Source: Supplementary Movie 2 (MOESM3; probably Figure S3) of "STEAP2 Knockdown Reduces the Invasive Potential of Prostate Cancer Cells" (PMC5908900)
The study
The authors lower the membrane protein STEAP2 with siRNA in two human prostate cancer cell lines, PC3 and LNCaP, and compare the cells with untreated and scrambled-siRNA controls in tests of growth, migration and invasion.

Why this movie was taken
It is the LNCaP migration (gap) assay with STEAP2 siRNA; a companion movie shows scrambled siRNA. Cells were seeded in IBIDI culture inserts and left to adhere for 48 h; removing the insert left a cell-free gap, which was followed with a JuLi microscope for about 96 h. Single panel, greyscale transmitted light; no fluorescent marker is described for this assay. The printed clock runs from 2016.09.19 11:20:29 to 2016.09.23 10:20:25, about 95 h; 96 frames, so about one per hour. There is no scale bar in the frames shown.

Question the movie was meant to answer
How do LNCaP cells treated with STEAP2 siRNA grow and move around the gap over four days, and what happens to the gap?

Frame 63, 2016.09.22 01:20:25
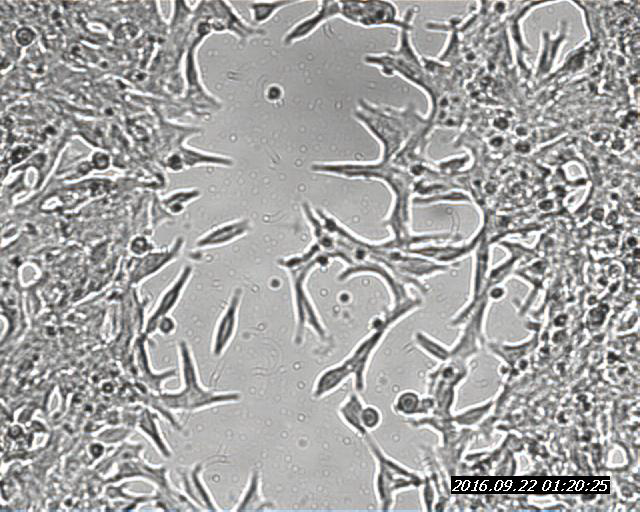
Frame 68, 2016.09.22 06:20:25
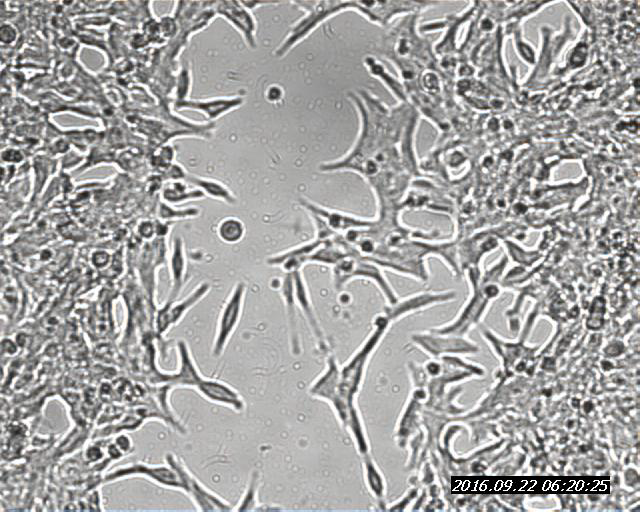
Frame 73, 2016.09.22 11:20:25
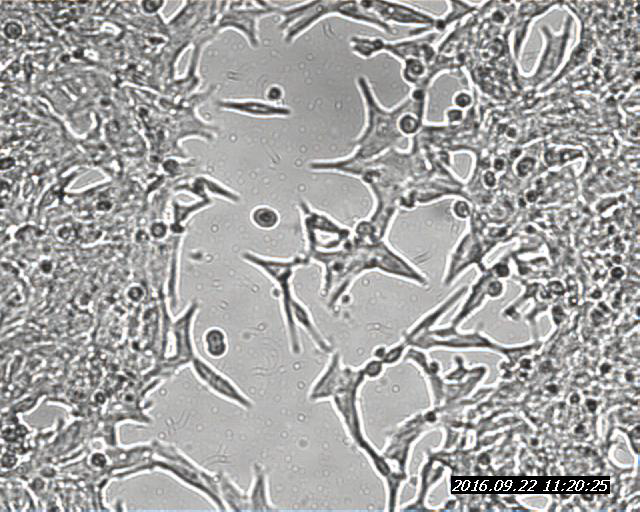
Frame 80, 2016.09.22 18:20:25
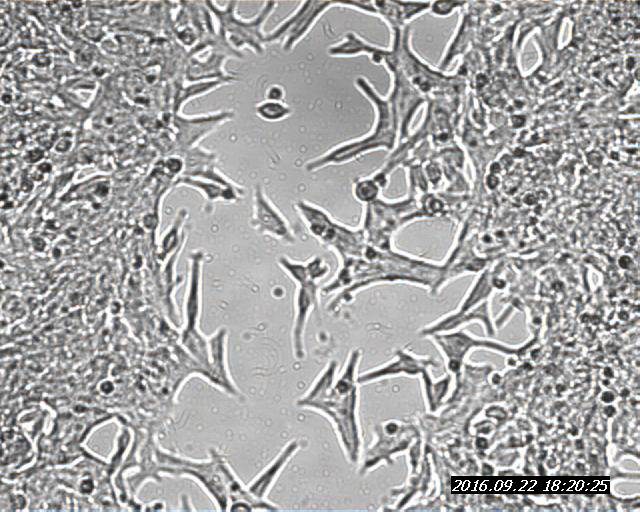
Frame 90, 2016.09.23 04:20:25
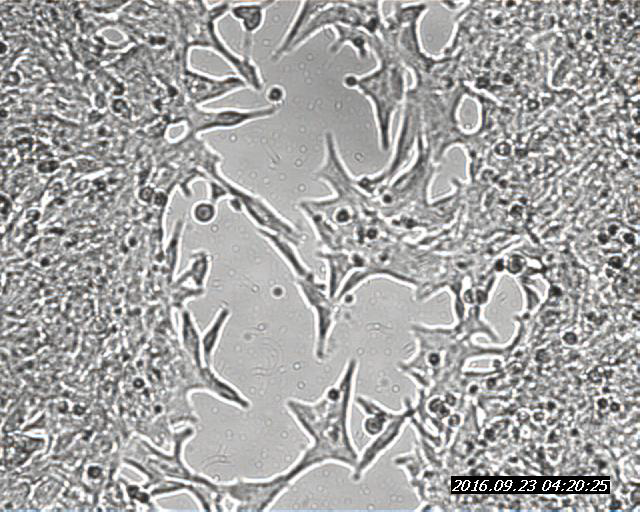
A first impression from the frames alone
A detached cell looks two-lobed, becomes a single round body again, then flattens as apparently one cell. Seen: a free spindle rounds, is two-lobed around frame 71, is a single oval or round body at frames 73-77, and at frame 79 is one triangular spread cell that later joins the middle strand. Known: weakly attached cells can fail abscission and become binucleate. Inference: the furrow regressed, so the same weak adhesion that breaks contacts here could produce tetraploid cells at the front. One case with hourly sampling and no nuclear label; overlapping daughters remain possible. My earlier notes report a similar case in the scramble movie, so STEAP2 need not be involved.

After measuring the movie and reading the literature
Dividing cell that may not have split
A lone prostate cancer cell pinched into two lobes, looked like one ball again and then flattened as one sheet, but the control movie shows that two cells can look just like this, so a failed division is possible and not shown.

The test that would settle this, a count of nuclei, cannot be run on unlabelled hourly images. What can be seen is one lone LNCaP cell that is a spindle at frame 67, a ball at 68, two-lobed at 69-71, a dark oval or round body at 72-76 and one ragged sheet from 78. The first reader's sequence is right, but the sheet is clear of other cells only to about frame 83.

Did the furrow regress? The round stage is weak evidence. A merged ball should look like the mother at frame 68 (368 px, aspect ratio 1.05). The body at 72-76 has 304-353 px and 1.18-1.29, and a core contrast of 115-129 against 111, which suits a tilted pair better. In the scramble movie a floating pair is two-lobed, looks small and round at 75-77, and is two-lobed again at 78-86. So looking single is not being single. This control is imperfect: its core darkens only slightly, its area jumps at 78, and at 87-92 the pair looks single with its area mostly kept, as real merging would give.

The sheet is better evidence but not decisive. Five free two-lobed bodies could be followed, and a relaxed search finds all of them. In the main movie 2 of 4 ended as one apparent cell (the focal cell, and one at 41-57), 1 of 4 parted into two as soon as it spread (50-53), and 1 of 4 could not be read. The one in scramble never re-spread. Against the one-cell reading, two rounded bodies in scramble spread as one apparent sheet at 79-83 and then drew out as two cells at 86-88. I therefore put one binucleate cell at about 45% and two joined or overlapping daughters at about 50%. Loss of one daughter is unlikely because no second body appears; the darkness measure, 79-92% kept, is weak because it also falls in the scramble pair. Rounding without division does happen here, twice, but without lobes.

The cause is untested: neither weak adhesion nor STEAP2 was measured, and 4 events against 1 give no rate. The paper's text and its two figures of this assay do not show or discuss the event; its G2/M rise in knockdown LNCaP cannot be tied to one cell.

The kind of event is known. Detached fibroblasts stall two-lobed, and on re-attachment most split while some become binucleate; soft gels have a similar effect. What would be new is only a possible example in LNCaP cells. Nuclear and membrane labels every few minutes would decide.

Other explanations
1) Furrow or bridge regression giving one binucleate cell, about 45%. FOR: one outline at 78-83; a division in the same movie parted as soon as it spread (50-53); one other free pair also ended as one apparent cell (frames 41-57). AGAINST: size and shape at 72-76; no nuclei visible.
2) Two overlapping or attached daughters, about 50%. FOR: tilt-like signature; in the scramble movie two rounded bodies (76-77) spread as one apparent sheet (79-83) and then drew out as two cells (86-88), a direct counterexample, 1 case. That pair may be two unrelated cells, not daughters. AGAINST: no parting at 78-83, after which the strand hides it.
3) One daughter lost, under 5%. AGAINST: 79-92% of integrated darkness kept, no second body. This measure is weak: in the scramble pair it also fell to about 72-77% at 76-77 (16.7k-17.9k from 23.1k at 73) with nothing lost.
4) Rounding without mitosis, under 5%. FOR: the same spindle rounded and re-spread at 55-57, and another free cell at 29-32. AGAINST: symmetric lobes for three frames at 69-71, absent in those two.
5) Effect of STEAP2 siRNA: untested; 4 free pairs against 1 gives no rate.

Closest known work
Nearest: PMC6702736 (opened by passages). Detached human BJ fibroblasts stall before abscission as lobed cells; on re-adhesion most split by traction and some become binucleate by furrow regression. Same: two-lobed while unattached, outcome decided on re-spreading. Differs: forced suspension, markers for nuclei and septin. Left as new: only a possible, unlabelled example in LNCaP cells rounding by themselves in a gap assay.
PMC3741384 (opened by passages): bi- and multilobular GD25 cells; re-attachment completes division in most, a portion become binucleate.
PMC4571092 (opened by passages): dermal fibroblasts on soft gels fail at the bridge and become binucleate.
PMC5438690 (opened by passages): in tumour spheroids dividing cells oscillate, cytokinesis fails, binucleate cells result.
PMC4223027 (opened by passages): LNCaP attach weakly and coatings change it; the passages found do not discuss division failure.
Seven searches gave no title or abstract on spontaneous cytokinesis failure in LNCaP.

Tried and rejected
Full regression by frame 72 as the simplest reading: disfavoured by area and shape, not excluded, since the scramble pair at 87-92 looks as merging would. Integrated darkness as proof that both daughters remain: weakened, it also falls in the scramble pair. Spread-area test of one versus two daughters: failed, outlines merged. Strict search missed the scramble pair, a known case; the relaxed one found all five. Counting nuclei: cannot be run without label. Drift or repeated frames: none. Bodies at 29-32 and 55-56 as further divisions: rejected, no lobes.

